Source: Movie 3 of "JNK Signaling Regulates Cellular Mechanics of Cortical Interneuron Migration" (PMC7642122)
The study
The authors grow explants of mouse medial ganglionic eminence (MGE), taken at embryonic day 14.5, on a layer of dissociated cortical cells. They film single interneurons moving out of the explants and test what the JNK pathway does, using a drug inhibitor or gene deletion.

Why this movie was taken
It is the untreated-side reference (control; the drug's vehicle is DMSO) for the behaviour of the leading process, the long extension at the front of a migrating interneuron, with a growth cone at its tip. Interneurons carry Dlx5/6-Cre-IRES-EGFP and appear green; the cortical feeder cells are unlabelled. Confocal z-series were taken with a 40× objective; the methods give 2 to 2.5 min between time points. The file holds two clips played one after the other, showing interneurons in different fields, each covering about 1 h, so the printed clock (h:min:s) should restart. The open white arrowhead was added by the authors to mark a point of interest. Scale bar 15 µm.

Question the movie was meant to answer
How does the shape of the leading process, at its tip and along its length, change over an hour in control interneurons?

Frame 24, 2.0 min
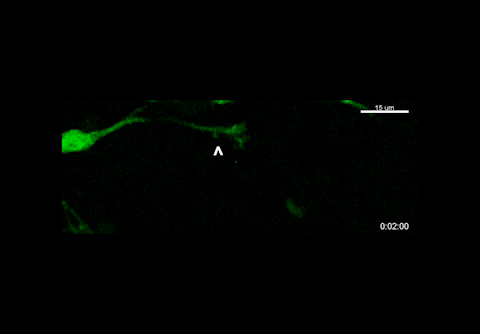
This interneuron, born in the MGE, is crawling over unlabelled cortical cells by the two-stroke cycle known for its class: the leading process extends and samples the surroundings, then the nucleus and soma are pulled into it. At the tip, a growth cone pushes out filopodia and lamellipodia by actin assembly, while microtubules support the shaft behind. In other MGE cultures the leading growth cone regularly splits, one of the pair collapses and its branch is eliminated, and new cones only rarely form along the shaft (PMC11412908). JNK is a plausible regulator because it phosphorylates microtubule-associated proteins such as doublecortin and MAP1B (PMC3514283). This control cell shows the process with JNK signaling intact, in a clip the authors title as a growth cone split.

EGFP, made under Dlx5/6-Cre, fills the cytoplasm and so outlines the cell. The soma tapers into a leading process nearly 50 µm long, whose dim middle stretch is probably thin or partly out of the focal planes. A thin process about 8 µm long leaves it some 11 µm ahead of the soma, either an older side branch or a neighbour's process crossing. The growth cone has advanced about 6 µm since 0 min on the printed clock and now spreads as an upper and a lower lobe. Just behind it, at the arrowhead, a protrusion about 2 µm long stands where the lower edge of the cone lay 2 min earlier, so it is probably membrane left behind by the advancing cone.

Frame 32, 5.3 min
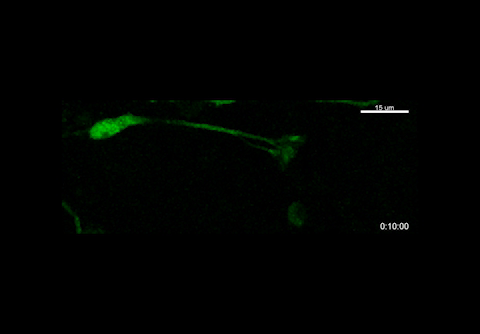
The interneuron completes a nucleokinesis step while its growth cone advances and splits. The tip gains about 18 µm in 8 min by the printed clock, roughly 2 µm/min. Meanwhile a swelling forms just ahead of the soma by 6 min, the cell body elongates into it, and between 8 and 10 min the rear jumps forward about 8 µm, leaving a faint trailing process. In other work such swellings hold the centrosome and Golgi (PMC4396449); actomyosin contraction at the rear and some microtubule-dynein pulling probably move the nucleus. Because both ends advance, the leading process stays about 50 µm long.

At the tip, the growth cone divides into two arms. By 4 min the small shaft protrusion has gone, and a prong about 7 µm long leaves the base of the cone, where the lower lobe spread at 2 min; the authors' arrowhead has moved on to it. By 10 min this prong is a thin arm about 14 µm long beside the main shaft, ending within the splayed cone. Its base lies on the former cone rather than on the shaft behind, so it is a product of cone splitting and not of the earlier protrusion. The thin process near the soma fades and is gone by 10 min, as the soma arrives at its base.

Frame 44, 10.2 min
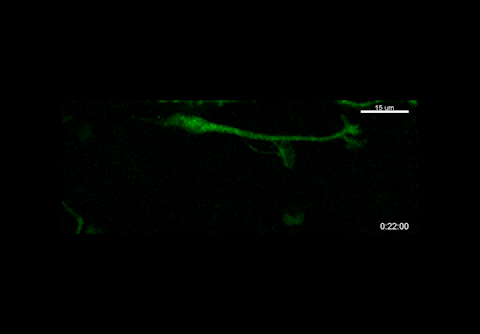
The interneuron keeps one arm of its split growth cone as the leading tip and leaves the rest behind as side branches. By 12 min on the printed clock, the upper lobe has pulled about 6 µm ahead on its own thin neck, and by 22 min it has gained about 19 µm (1.6 µm/min) and splays into new lobes. The lower arm stalls with its own small cone beside the shaft. A second thin process, already about 11 µm long at 12 min, leaves the shaft where the base of the cone lay at 10 min, so it probably also comes from the divided cone; it reaches about 13 µm at 14 min and then shortens. The bases of both branches stay nearly in place while the shaft extends past them, suggesting adhesion to feeder cells. By 20-22 min their ends meet in a flared, growth-cone-like foot, so the losing side still has active protrusion and has not been retracted.

The soma advances roughly 23 µm in uneven steps. After rounding at 16-18 min, it elongates into the process at 20 min, then its rear jumps about 8 µm. The proximal shaft thickens, probably as cytoplasm and nucleus enter it, while the leading process stays near 50 µm.

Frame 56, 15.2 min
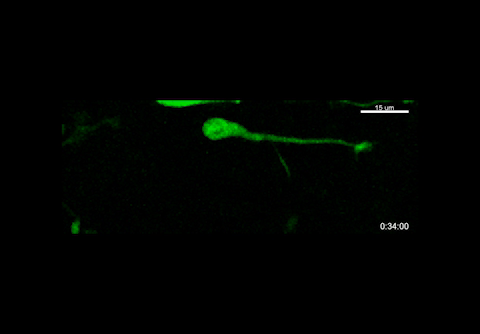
The interneuron makes a second branch choice at its tip, clears older side branches, and lets its soma catch up. By 24 min on the printed clock, the growth cone has forked into two arms of similar size. The upper arm thins to a bare process by 28 min and is gone by 30 min, while the lower arm keeps a splayed end and becomes the leading tip. Losing a growth cone before withdrawing suggests that adhesion and actin assembly fail first.

Along the shaft, the proximal thin branch withdraws by 28 min. The other loses its broad foot yet extends to about 19 µm at 30 min, then shortens to about 11 µm, so a side branch can still explore before it retracts.

The tip gains only about 3 µm in 12 min. The soma, irregular with short protrusions at 24-28 min, rounds up and its rear advances about 7 µm between 30 and 34 min, probably by actomyosin contraction. The leading process therefore shortens to about 40 µm.

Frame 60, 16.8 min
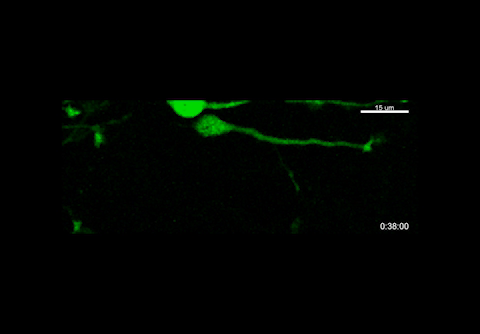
The interneuron pauses between nuclear steps: its soma slips back while the tip and a side branch extend again. By 36 min on the printed clock the swelling ahead of the soma has collapsed into a narrow shaft. By 38 min the rear has moved back about 2 µm, with a faint trailing process now visible. Nuclear pulling has probably relaxed, letting tension or weak adhesion at the rear win. A brighter neighbouring interneuron has also come almost alongside, so contact or crowding could displace the soma.

The growth cone moves forward about 3 µm and spreads a dim, thin lobe, so with the soma's slip the leading process regains nearly 50 µm. The side branch springs from about 12 to 19 µm within 2 min and is about 17 µm long at 38 min, with a small swelling along it. Its shortening at 34 min was therefore not the start of final retraction. A splayed protrusion about 5 µm long on the opposite side of the shaft, farther toward the tip, appears only at 36 min, as expected of a transient filopodium or small ruffle.

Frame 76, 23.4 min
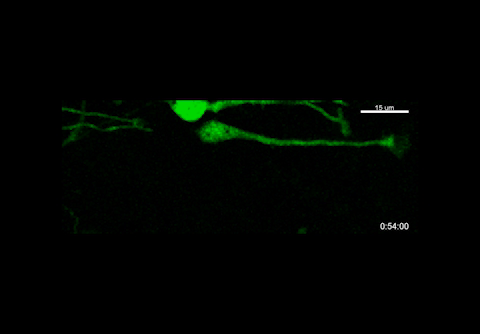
The interneuron withdraws its last long side branch and later extends its leading process while the soma stays in place. The side branch is still about 16 µm long at 40 min, but only a stub of about 6 µm remains at 42 min. It is a small bump by 48 min, and a nub of about 1 µm still marks the site at 54 min. Such fast withdrawal suggests lost adhesion and microtubule support, but EGFP cannot show either.

The growth cone reshapes without net advance until 50 min, forking briefly at 46 min. By 54 min its neck has moved about 8 µm, roughly 2 µm/min, behind one broad, thin lamellipodium. A neighbour's growth cone appears to touch the shaft just behind the tip at 46-48 min and the base of the growth cone at 50-52 min, and is separate again at 54 min. The tip was already stalled before this contact, and the neck starts forward by 52 min while the neighbour is still there, so contact is unlikely to be what held it, though the two cells may lie at different depths.

The soma shifts back and forth by 2-3 µm, so the slip noted earlier may be ordinary wobble. By 54 min the leading process reaches about 55 µm, and the soma tapers broadly into it, possibly preparing another nuclear step.

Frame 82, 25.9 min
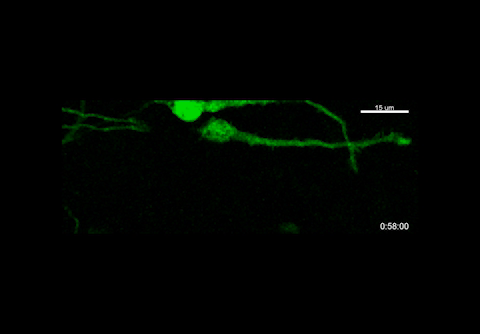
The interneuron consolidates its growth cone, turning exploratory membrane into leading process, while its soma fails to take another step. The broad lamellipodium seen at 54 min collapses by 56 min into a compact bulb. The EGFP-rich core moves about 4 µm into the space the lamellipodium had covered, while the outermost edge barely advances. Microtubules and organelles probably enter as the thin actin sheet withdraws. By 58 min the tip is narrow again, with short spikes just behind it and a more irregular shaft, so small protrusions resume.

The soma's broad taper, read earlier as possible preparation for nucleokinesis, did not lead to a step by 58 min: the soma rounds up, shifts forward 2-3 µm, then slips back. The leading process stays near 55 µm.

A neighbour's process reaches the shaft by 56 min and extends past it by 58 min, gaining about 12 µm in 4 min. It neither stops there nor makes the shaft retract, though the two may lie at different depths.

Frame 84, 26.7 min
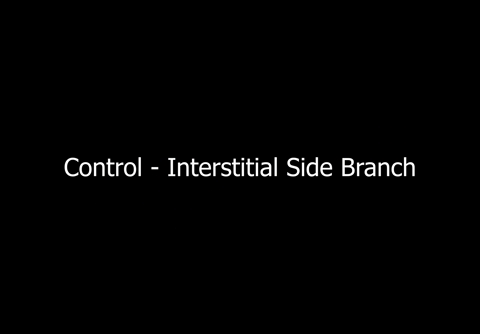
No cell is visible here: the first interneuron's record ended at 58 min, and the authors' title now announces a second control clip about an interstitial side branch. Nothing can be added about how the first cell's paused soma or consolidated tip behaved afterwards.

An interstitial branch sprouts from the shaft of the leading process, behind the growth cone, whereas a split divides the growth cone itself. In sensory axons, shaft branching begins when a transient actin patch pushes out a filopodium, which matures into a branch only if microtubules enter it (PMC8899016). The shaft's microtubule bundle must loosen or be cut locally for that, a step where JNK, through its microtubule-associated targets, could plausibly act. The authors titled the first clip as a growth cone split, and the early branch there did arise at the cone, so the two clips show the two routes by which this process can branch. In the next cell, the tests are whether the branch starts on the shaft and how long it survives.

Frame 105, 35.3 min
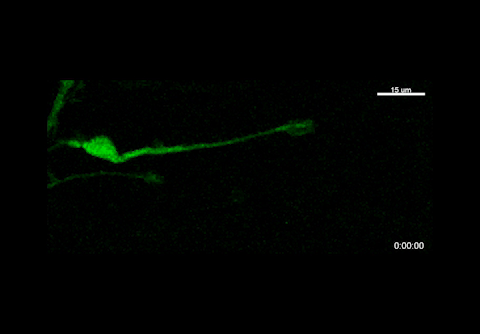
A second control interneuron begins its record here (printed clock 0:00), with a long leading process and no established side branch, so any shaft branch can be followed from its start. The process runs about 60 µm from the soma to a single growth cone, a broad paddle about 8 µm long whose dim margin around a brighter core suggests a thin lamellipodium around the microtubule-rich neck.

On the shaft, about 12 µm ahead of the soma and some 50 µm behind the tip, a faint bump about 2 µm high stands on one side. It could be a local actin-driven ruffle of the kind known to precede interstitial branches, or a remnant of an earlier one. If a branch grows from it, growth cone splitting is ruled out as its origin.

The process bends sharply where it leaves the soma, probably around an adhesion or an unlabelled feeder cell. A short trailing process carries a small swelling. A neighbour's growth cone lies about 10 µm from the shaft, without contact.

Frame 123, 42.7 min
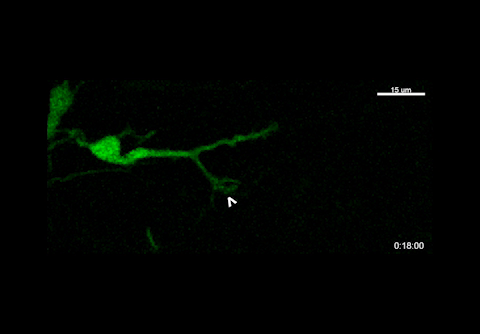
The interneuron builds an interstitial branch while its original tip loses ground. The branch base lies on the shaft about 27 µm behind the tip, ruling out a growth cone split. Local protrusion comes first: from 2 min on the printed clock a bump stands near the future branch site but on the opposite side, some 10 µm ahead of the bump noted at 0 min; protrusions appear on both sides at 8 min, and several fingers on one side at 10-12 min. By 14 min one carries a splayed growth cone. A rival nearer the tip reaches about 15 µm as a thin process at 14 min but is gone by 16 min. The survivor is about 17 µm long by 18 min, having grown nearly 2 µm/min. This suggests competition among actin-driven protrusions, with microtubules probably entering the one that lasts.

The original growth cone narrows from a paddle by 8 min, while the side protrusions are still only a few micrometres long, and the tip retracts about 12 µm by 18 min. The cone's collapse therefore comes before the branch has grown, so the branch did not set it off; losing the front cone may instead have favoured protrusion on the shaft.

The soma advances only about 2 µm but sprouts its own process from 8 min, about 12 µm long by 18 min. The proximal shaft also thickens, possibly a swelling before nucleokinesis.

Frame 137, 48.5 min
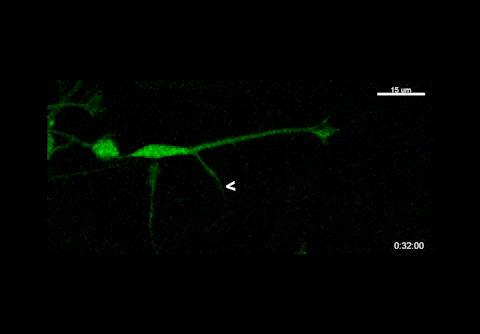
The interneuron reverses its choice, rebuilding its original tip and starting to withdraw the interstitial branch. The original growth cone reappears at 20 min on the printed clock and is broad by 22 min. From 18 to 24 min tip and branch extend together, the tip at about 0.8 µm/min and the branch to about 22 µm. The branch's cone shrinks to a small knob and is gone by 26 min; the main tip then speeds up, gaining about 14 µm from 24 min (1.8 µm/min), while the branch stalls and shortens to about 17 µm by 32 min. Two growing ends at once argue against a strict trade of material between them, although the later switch fits competition for membrane, tubulin or traction. The soma's own process fades to a faint trace at 30 min and is gone by 32 min.

The proximal swelling grows into a spindle about 17 µm long that reaches the branch base, while the rear body shrinks without advancing and the neck between them thins. Cytoplasm has probably moved forward ahead of nucleokinesis; in other MGE cells a constriction likewise separates the nuclear region from a swelling that holds centrosome and Golgi (PMC4522564). EGFP cannot locate the nucleus, and two overlapping cells separating remains possible. A neighbour's growth cone approaches within about 2 µm of the swelling, without clear contact.

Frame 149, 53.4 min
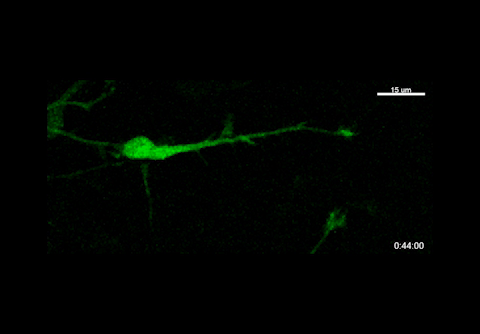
The interneuron completes the nuclear step its swelling prepared, while it dismantles the interstitial branch and starts new protrusions elsewhere on the shaft. The rear body barely moves until 38 min on the printed clock, then puts out short protrusions toward the swelling. The neck shortens and thickens by 40 min, and by 42 min the rear has jumped about 6 µm and merged with the swelling. This favours nucleokinesis over two cells separating, although overlapping cells are not excluded. Rear actomyosin contraction and microtubule-dynein pulling probably drive the jump; myosin does gather behind the nucleus at this stage in other MGE cells (PMC11412908).

The branch shrinks from about 17 to 7 µm by 40 min and persists as a thin remnant. The tip meanwhile slows to about 0.5 µm/min, gaining only about 6 µm, so material leaving the branch does not simply speed the tip. The tip's broad growth cone narrows to a knob on a thin neck. Small bumps on the shaft at 42 min precede, by 44 min, a splayed protrusion about 8 µm long and a shorter opposite spur, both nearer the tip than the old branch, so exploration may be shifting to the shaft.

A neighbour's growth cone appears to touch the swelling at 34-36 min, then draws back before the jump; any causal link is unproven.

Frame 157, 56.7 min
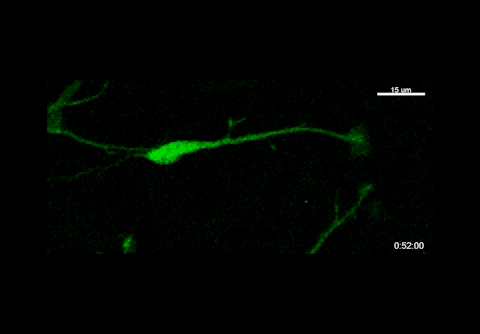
The interneuron keeps translocating its soma while it rebuilds the growth cone and tests shaft branches. The rear advances about 7-8 µm between 44 and 52 min on the printed clock, at a steadier pace than the earlier jump. The two-part body merges into one spindle, further favouring nucleokinesis over two separating cells.

The growth cone widens again by 46 min and forms a dim lamellipodium nearly 10 µm across by 52 min, so the suggested shift of exploration to the shaft was only temporary. The splayed shaft protrusion thins to a process about 7 µm long that forks at its end by 50-52 min. A second protrusion on the opposite side splays at 46-48 min but is only a faint remnant by 52 min, so neighbouring protrusions have different fates, perhaps through differing adhesion or microtubule entry. The old branch's remnant is gone by 46 min.

A neighbouring interneuron splits its growth cone by 46 min; by 50 min one arm has lost its splayed end while the other keeps it, echoing the first clip's branch choices.

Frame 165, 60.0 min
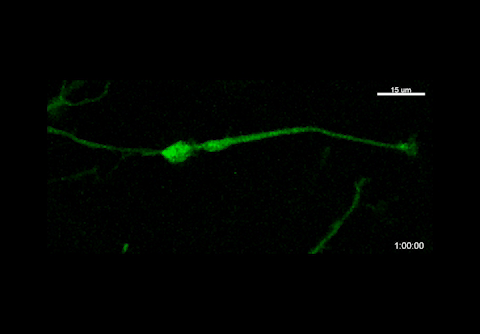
The interneuron begins another two-stroke cycle, driving its tip forward and separating a new swelling from the soma while it eliminates its last shaft branch. The growth cone advances about 15 µm between 52 and 60 min on the printed clock (1.9 µm/min), narrowing from a broad lamellipodium to a small, splayed end. The soma's rear gains only about 5 µm, so the leading process reaches roughly 70 µm.

The forked shaft branch becomes a single process about 11 µm long at 54 min, is a faint remnant at 56 min and is gone by 58 min. The tip makes its largest step, about 5 µm, at 52-54 min while this branch is still lengthening, so its advance did not wait for the branch to withdraw; both ends can draw on growth at once.

The spindle-shaped body redivides: a swelling appears by 54-56 min, and the neck behind it thins as the rear body rounds. This repeats the form seen before the earlier jump, so the swelling probably carries centrosome and Golgi ahead of the nucleus, but no jump follows by 60 min. The neighbour also withdraws its arm that had lost its splayed end, completing its branch choice.

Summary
Two control interneurons, with JNK signaling intact, crawl by a two-stroke cycle: the leading process explores, then the soma catches up in jumps. Times are printed clocks.

In clip 1, titled by the authors as a growth cone split, the cone divides at 2-4 min and one arm leads from 12 min, leaving two side branches at the old cone's site. The cone forks again by 24 min, and the losing arm is gone by 30 min. Side branches persist, regrow and withdraw; the last collapses from 16 to 6 µm at 40-42 min and dwindles to a small nub. The soma advances about 45 µm by 34 min, then makes no further lasting step, while the process ends near 55 µm.

In clip 2, the original cone narrows by 8 min, and small shaft protrusions give rise to an interstitial branch, which carries its own growth cone by 14 min and reaches about 22 µm. The original tip retracts until 18 min, then recovers, at first while the branch still grows and faster once the branch has lost its cone (17 µm at 32 min, gone by 46 min). A swelling forms ahead of the soma, and the rear jumps at 40-42 min. Later shaft branches also vanish, and the process reaches about 70 µm by 60 min.

Actin, microtubules and motors were inferred, not seen.

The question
The control leading process remodels continually but keeps one dominant shaft. It branches in two ways, by splitting its growth cone (clip 1) and by sprouting from the shaft (clip 2). Its tip alternates between broad, split and compact forms within minutes, and advances in bursts of about 1.5-2 µm/min. Along its length, protrusions appear on either side; most withdraw within minutes, while a few last tens of minutes. Length varies between about 40 and 70 µm.

The movie answers clearly for these two cells, but only partly for controls generally: the clips were selected, and branch rates need many cells. The frames at 2.0 and 5.3 min show the cone's lobes becoming separate arms; 48.5 and 60.0 min show the interstitial branch, then its absence. Splitting followed by collapse of one cone is also the usual pattern in other MGE cultures, where new cones on the shaft are rare (PMC11412908).

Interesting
1. Tip and branch in clip 2 seem to trade growth, but their timing fits a simple trade poorly. The tip's cone collapses before the branch grows, both extend together at 18-24 min, and the tip slows at 32-44 min while the branch shrinks. The branch may therefore follow loss of the front cone rather than cause it. Confidence is low to moderate, from one cell. Collapsing the cone locally, or laser-cutting the branch, would separate these; microtubule plus-end and actin reporters could show what is redistributed.

2. The swelling in clip 2 becomes as large as the rear body, well beyond a small bulge. A wild-type interneuron in the same paper's Movie 6 divides into a similar rear body and swelling, then merges them. Cytoplasm may move forward before the nucleus, or the nucleus may already lie inside. Nucleokinesis is likely, since the parts merge and later redivide, but overlapping cells are not strictly excluded. Nuclear and centrosome markers, with sparse labelling, would decide.

3. Clip 1's soma stalls from 34 to 58 min while its process keeps branching and extending. Tip exploration may not be enough to trigger nucleokinesis. The stall is clear, its cause unknown; a crowding neighbour is possible. Imaging the centrosome and myosin, at varied cell density, could test this.

